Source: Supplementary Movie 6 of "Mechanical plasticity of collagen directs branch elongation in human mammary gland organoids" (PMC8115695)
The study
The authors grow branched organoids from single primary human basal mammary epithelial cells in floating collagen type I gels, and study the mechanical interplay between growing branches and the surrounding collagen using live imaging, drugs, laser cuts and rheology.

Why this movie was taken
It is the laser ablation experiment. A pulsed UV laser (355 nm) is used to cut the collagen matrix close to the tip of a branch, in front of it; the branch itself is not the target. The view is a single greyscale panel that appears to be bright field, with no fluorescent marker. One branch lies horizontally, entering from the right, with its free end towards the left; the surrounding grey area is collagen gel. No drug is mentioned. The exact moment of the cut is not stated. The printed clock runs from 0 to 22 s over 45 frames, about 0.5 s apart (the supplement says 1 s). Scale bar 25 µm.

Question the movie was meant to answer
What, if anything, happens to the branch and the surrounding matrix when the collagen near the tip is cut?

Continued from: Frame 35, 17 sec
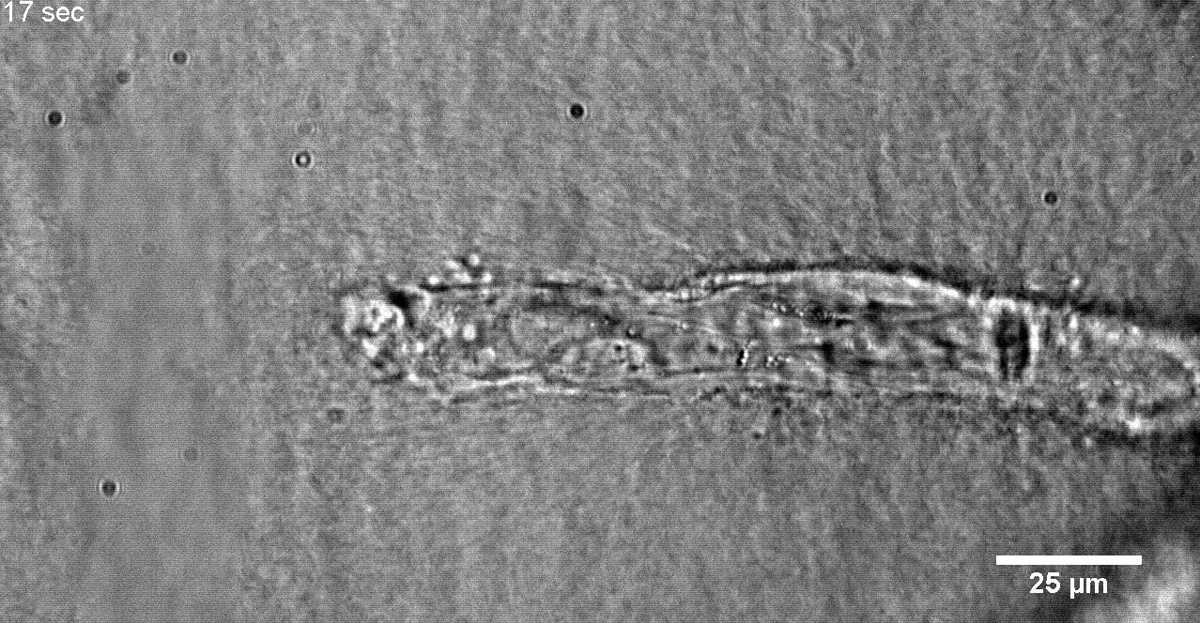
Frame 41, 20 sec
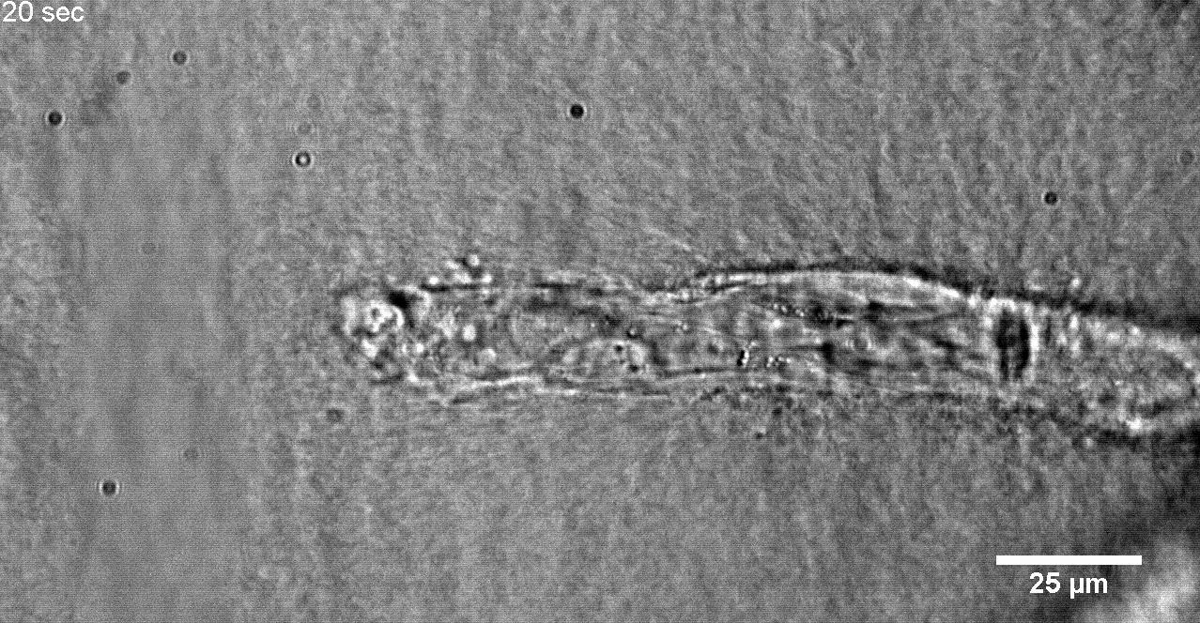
The branch and its attached collagen stay at rest: the tip, the dark bar and the near edge of the cut move by less than 0.1 µm over these three seconds, and the tip cells keep their blebs and outlines. The new position has now held to within a few tenths of a micrometre for roughly ten seconds, far longer than the half-second burst that produced most of the retreat. The recoil of the branch therefore behaves as a single, decaying mechanical response, with no second phase of cell contraction or advance.

The far face of the cut is still moving, drawing away from the branch by about 0.3 µm, so the gap opens slowly from that side only. The severed collagen has neither sprung back nor re-bridged it, and only faint shadows vary inside, perhaps out-of-focus material or loose fragments in fluid. Why the far gel relaxes for longer is not shown; it may be held more loosely than the gel around the branch. The growing separation fits lost tension across the cut, with material removed by the laser also contributing to its width. Whether the cells later re-grip the collagen and rebuild tension lies beyond this timescale.

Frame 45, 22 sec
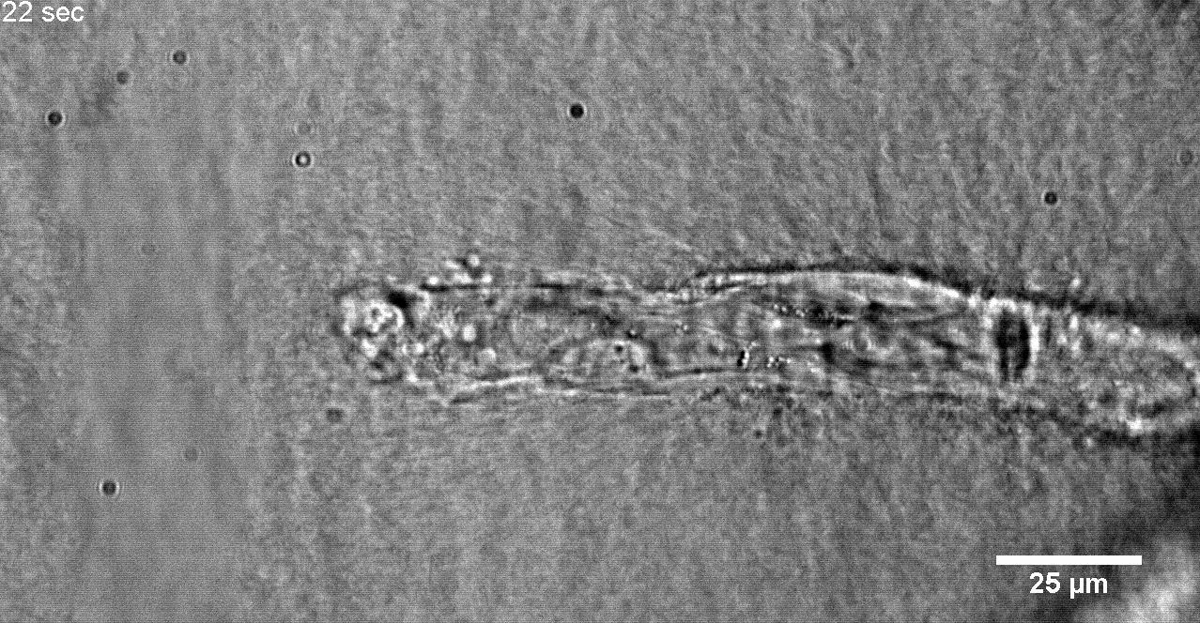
The branch and its attached collagen end the movie at rest: over these last two seconds the tip, the dark bar and the near face of the cut do not move measurably. The far face still creeps away by nearly 0.2 µm, so the gap stays open, free of visible fibres and slightly widening. The tip cells keep their blebs and outlines, so the cut has caused no visible detachment or injury within about 20 seconds.

Taken together, the half-second recoil centred on the branch, the slow tail shared by cells and gel, the opposite creep of the far gel and the lasting plateau best fit a branch and matrix that were under mutual tension, with the tip probably pulling on collagen ahead of it. The movie cannot show how much of that tension came from ongoing actomyosin contraction and how much was already stored in remodelled collagen. Blocking contractility before the cut would help separate them, and uncut or branch-free gel would test for a laser-induced push.

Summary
A branch of human basal mammary cells and its collagen formed one mechanically coupled system. The tip cells probably gripped fibres by integrin adhesions, and cell junctions carried load along the branch; neither is labelled here. At 0–1 s branch and gel were still, with faint striations fanning from the tip. At about 1 s a smooth, fibre-poor gap opened ahead. Within half a second the tip sprang back about 4 µm and swung nearly 5 µm sideways, while the dark bar far behind retreated almost as much. Tip and bar moved 1 and 0.7 µm more by 2 s, then crept at about 0.3 µm/s around 5 s and 0.1 µm/s by 8 s. Collagen between gap and tip moved with the cells. From about 11 s the branch came nearly to rest some 7 µm behind its start, with only tenths of a micrometre of creep left. Fast elastic release followed by viscous or poroelastic relaxation fits this course. Collagen beyond the gap crept the other way, by nearly 4 µm from 2 s on, and was still moving at 22 s. The gap stayed open at about 30 µm, while the dark, probable bubbles disappeared without the branch returning. Rates follow the printed clock; the listed 1 s per frame would halve them.

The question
When the collagen ahead is cut, the branch and attached gel recoil away from the cut, the far gel recoils the opposite way, and the branch does not advance. This indicates tension between tip and matrix and argues against a branch that mainly pushes. The decisive evidence is the step at about 1 s and its shape: near the tip the retreat is centred on the branch, while gel 10–25 µm to either side retreats only about 1 µm, even where it faces a dark shape. A push along the cut face should have moved that gel too. The slowing from 2 to 8 s and the plateau from about 11 s support it. In the study's companion cytochalasin D movie, gel around the organoid moves outward, as expected if actin-based pulling had stretched it. The movie answers what happens clearly, but why only partly. A local bubble push leaving a permanent dent is unlikely but not excluded, and active contraction cannot be separated from tension stored in collagen. It is one branch without drug or branch-free control, and distance moved is not force.

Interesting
First, the dark bar, over 100 µm behind the tip, moved about as far as the tip, with about 1 µm of shortening between them. Near the tip the gel moved too little to have carried the branch, whereas toward the base the gel was dragged along. The branch probably carries load along its axis like a cable and passes it to the gel gradually. Weakening cadherin junctions before the cut would test this.

Second, the sideways swing was not the branch's alone: gel on both flanks moved the same way, by several micrometres near the tip and about 1 µm near the bar. The cut may have released shear or oblique tension in the gel, or the laser impulse may have been oblique. I am confident of the swing, not the cause. Fibre imaging with cuts at different angles would help.

Third, the far gel kept creeping after the branch had nearly stopped and the dark shapes had gone. The branch and its flanking collagen may be better anchored, so they settle sooner. This is a guess; cuts at different distances from the tip, with beads embedded in the gel, would test it. The bar itself resembles a metaphase plate that would divide its cell along the branch, but a DNA marker would be needed to tell.

